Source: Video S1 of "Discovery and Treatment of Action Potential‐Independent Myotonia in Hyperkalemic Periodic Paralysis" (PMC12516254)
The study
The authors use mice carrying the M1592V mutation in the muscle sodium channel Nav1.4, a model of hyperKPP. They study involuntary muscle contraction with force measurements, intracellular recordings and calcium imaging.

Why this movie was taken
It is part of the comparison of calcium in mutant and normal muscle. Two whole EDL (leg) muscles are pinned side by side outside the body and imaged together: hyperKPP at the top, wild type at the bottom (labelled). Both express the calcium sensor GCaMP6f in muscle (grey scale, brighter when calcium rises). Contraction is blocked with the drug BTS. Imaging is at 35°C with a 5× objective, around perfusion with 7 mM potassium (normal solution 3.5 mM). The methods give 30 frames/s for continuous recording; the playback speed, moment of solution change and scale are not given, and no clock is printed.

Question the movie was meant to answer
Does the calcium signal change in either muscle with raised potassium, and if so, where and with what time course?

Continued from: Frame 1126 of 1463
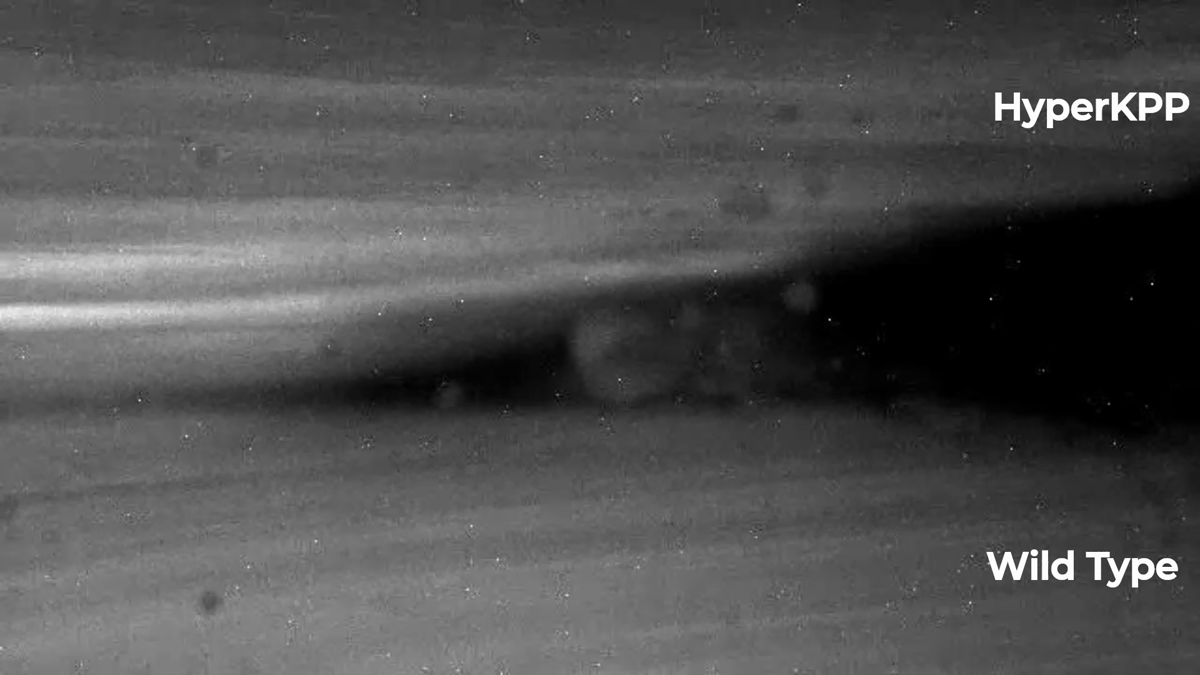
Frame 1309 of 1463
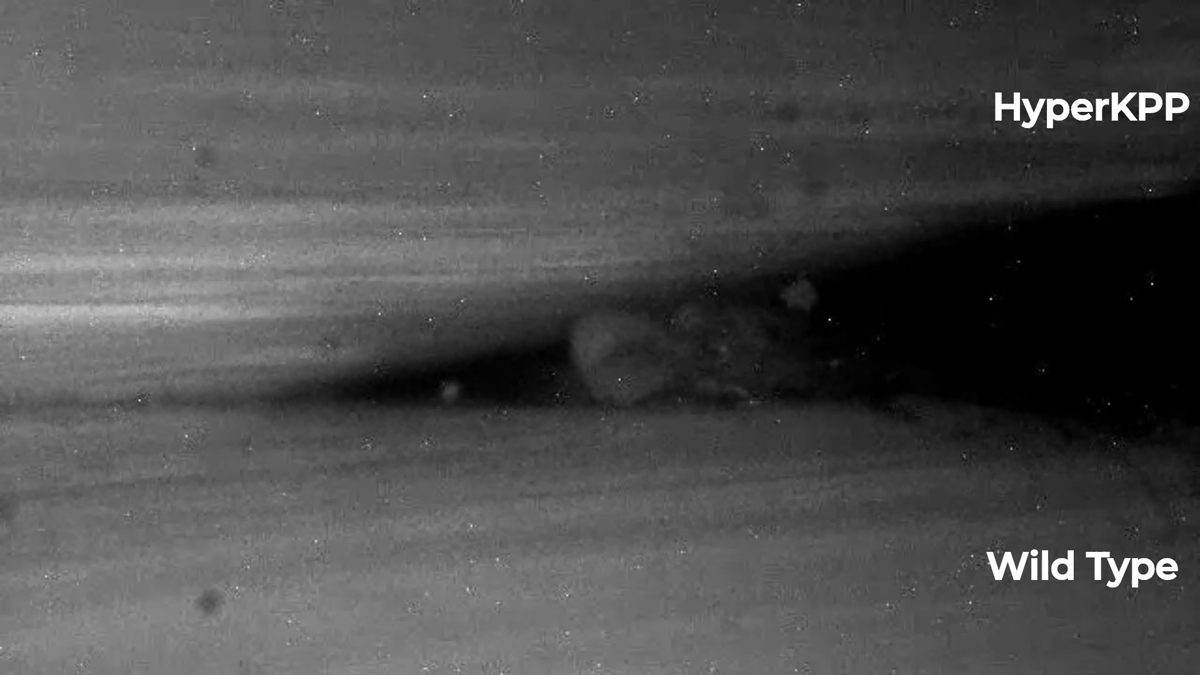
The fibre near the free edge of the hyperKPP muscle passes from separate calcium pulses to a fused plateau, while fibres around it join. For about 70 frames it keeps switching between the surrounding glow and a bright peak, at roughly six- to seven-frame spacing. After about frame 1200 the dips become shallow, and it stays near its peak level with only slow waves until about frame 1290. Firing that becomes faster, or SERCA that falls behind, would fuse the pulses in this way; a sustained depolarization replacing action potentials would also do so.

Meanwhile fibres farther from the edge step up near frame 1160, and stripes in the dimmer strip between the edge fibre and the last-recruited band step up near frame 1173, filling a broad zone. The gap I noted before has therefore closed, which makes local spread, perhaps through released potassium, more plausible without proving it. From about frame 1210 the long-dim outer territory also brightens, slowly, diffusely and without pulses, by about half over some 35 frames.

The zone fades gradually after about frame 1240, and near the end the edge fibre dims too, probably as release slows and SERCA catches up. At that point the tissue between the muscles sharpens and the free edge changes outline, so a focus shift or small movement may contribute to the drop and expose the thin stripes now visible near the edge. Wild-type fibres show no comparable surge.

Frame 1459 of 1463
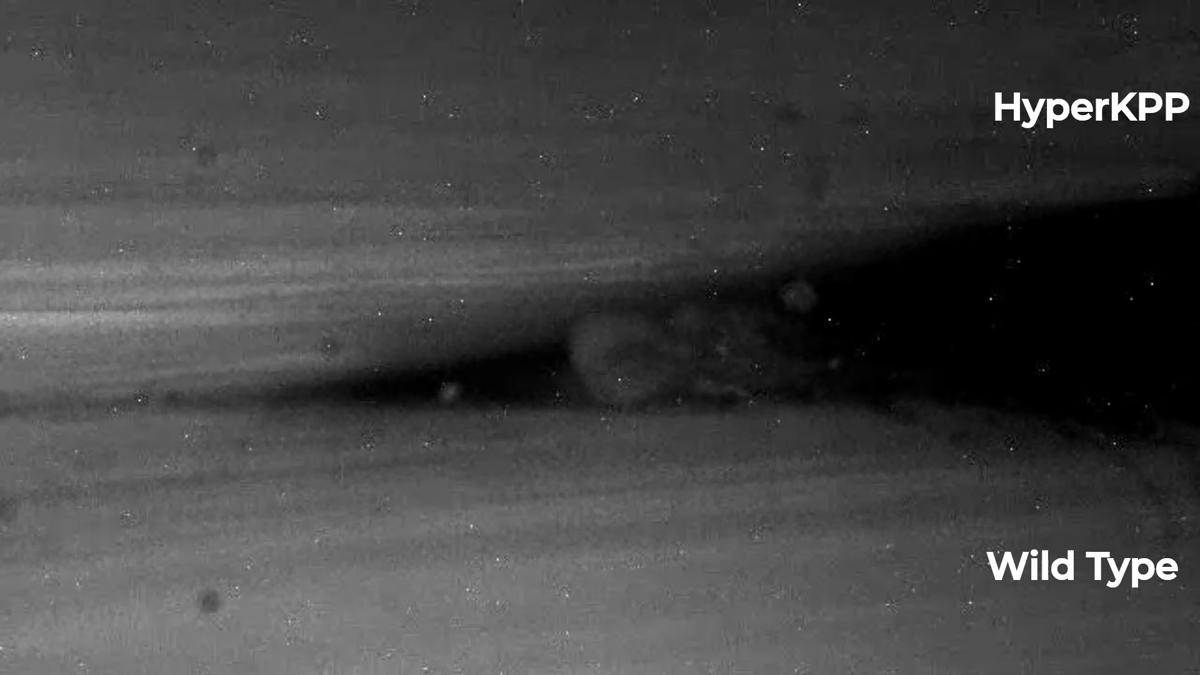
The hyperKPP muscle makes one more broad calcium surge and then quiets. Within about ten frames, near frame 1320, fibres across the outer territory, which already carried a moderate glow, brighten together by up to about 40 per cent, while the edge fibre weakens slightly. The surge peaks for some 12 frames and then sinks smoothly, back to its earlier level by about frame 1380 and lower still afterwards. It shows no separate pulses, so the fibres may be firing fast enough to fuse, or be briefly and jointly depolarized; either way they still had releasable calcium, and SERCA could still clear it.

Near the free edge, two stripes regain a little signal around frames 1390 to 1430 and then decline slowly, in place and in focus, so they are probably separate fibres with residual release.

The wild-type muscle ends within about one per cent of its level at the start, so bleaching or lost illumination explains little. Against that control the outer hyperKPP fibres are close to their starting level, but those near the free edge remain well above theirs, although sharper focus may contribute.

Across the movie, only hyperKPP fibres show recurrent calcium rises, some as myotonia-like pulses and others as smooth plateaus. Whether this last quiet is recovery, depolarization block or another pause is unknown, and without a marked solution change, potassium's role cannot be timed.

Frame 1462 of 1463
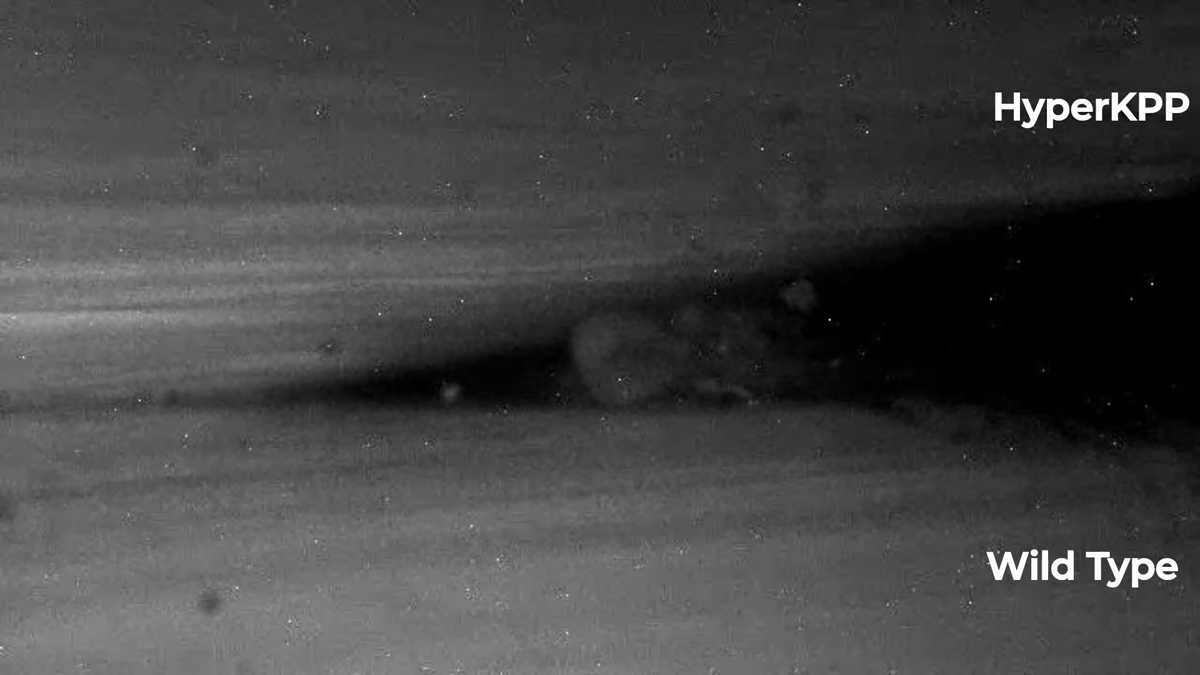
Neither muscle visibly changes its calcium over these last three frames. The hyperKPP fibres near the free edge keep their lengthwise stripes in the same places, and the outer territory stays dim. Differences of a few per cent at most are no larger than the grain and slow drift seen before, so they are not evidence that any fibre started or stopped.

Earlier, hyperKPP fibres switched on or off within two or three frames, so this stillness means that no visible fibre fired a strong burst here. The muscle has not returned to its starting state, though: the fibres near the free edge still glow well above their level in the first frames, while the wild type matches its own. They may be fibres in which slow RyR1 release is balanced by SERCA, perhaps held partly depolarized, though sharper focus may add to their contrast. The recording ends in a lull like earlier ones that proved reversible, so it cannot show whether these fibres have recovered, become inexcitable or merely paused.

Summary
In skeletal muscle, Nav1.4 action potentials enter the T-tubules, where Cav1.1 opens RyR1; SERCA then returns calcium to the store. HyperKPP mutations of Nav1.4 increase a persistent sodium current that can drive repetitive firing or, when depolarization deepens, inexcitability [PMC8079152]. GCaMP6f shows the calcium but not the voltage.

The hyperKPP muscle starts mostly dim, with two brighter bands (frame 1). Single fibres light from frame 10, before and after a brief loss of focus (about 34-52), and outer fibres follow by 190. From about 175 two kinds of signal coexist. Some fibres hold smooth plateaus; others pulse between fixed levels, with an apparent spacing of six to nine frames (outer fibres 175-376, free edge 250-495, an inner fibre 702-810, an outer fibre about 995-1060, an edge fibre 1114-1200). The muscle is quietest around 600-690, surges abruptly at 817 and stays active past 988. Activity then moves toward the free edge, where pulses fuse into a plateau after about 1200. A brief smooth outer surge (1320) fades, leaving raised calcium near the edge (1462). Wild-type fibres show no comparable rise. At 30 frames/s in real time the movie would last about 49 seconds and the pulses would come about four times a second, but playback speed is unknown.

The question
The movie answers this partly. It clearly shows a difference between the muscles: only hyperKPP fibres show large, recurrent calcium rises, in lengthwise bands that differ between neighbours and move among the outer, middle and free-edge territories. The wild type varies by only a few per cent, part of which follows light scattered from the mutant muscle, and ends where it began. Frames 193, 454-457, 702-817 and 1114-1309 show this best. The course is intermittent, with fast onsets, rhythmic pulses, plateaus, pauses and restarts, not one steady rise. The movie does not show that potassium caused it, because the solution change is unmarked and no clear 3.5 mM baseline or washout is identifiable; in other work M1592V EDL also contracts without stimulation before potassium is raised [PMC4760441]. One muscle pair cannot establish reproducibility.

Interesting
First, pulses and smooth plateaus may be different events. A single action potential gives a visible GCaMP6f transient in mouse EDL [PMC8730720], so pulses are probably action potentials or short bursts. Plateaus could be fused firing or depolarization without action potentials. The study's companion movie, titled "Non-AP myotonia", shows the second as a slow, smooth, muscle-wide rise in hyperKPP only, more than doubling the raw signal without pulses. I am fairly confident of the pulses and unsure of the plateaus. Intracellular recording during imaging would separate them.

Second, a steady glow sometimes comes before pulses (631 before 702; 1067 before 1114), and late pulses fuse into a plateau. A partial depolarization could bring a fibre to threshold and a deeper one end its action potentials. This is a guess; voltage recording, or tetrodotoxin given during each phase, would test it.

Third, nearby fibres sometimes join together (795, 817), and activity drifts toward the free edge. Potassium released by firing fibres might recruit others, or fibres may share thresholds or perfusion. I am moderately sure of the clustering and doubtful of true spread. Potassium-sensitive electrodes, stimulation of a single fibre and altered perfusion direction would test this.

Fourth, the free edge shifts during some active periods (190, and fastest at the 817 surge), although myosin is blocked. Residual force is possible, as is passive rolling; I have low confidence in either. Simultaneous force measurement or a higher BTS dose would help.

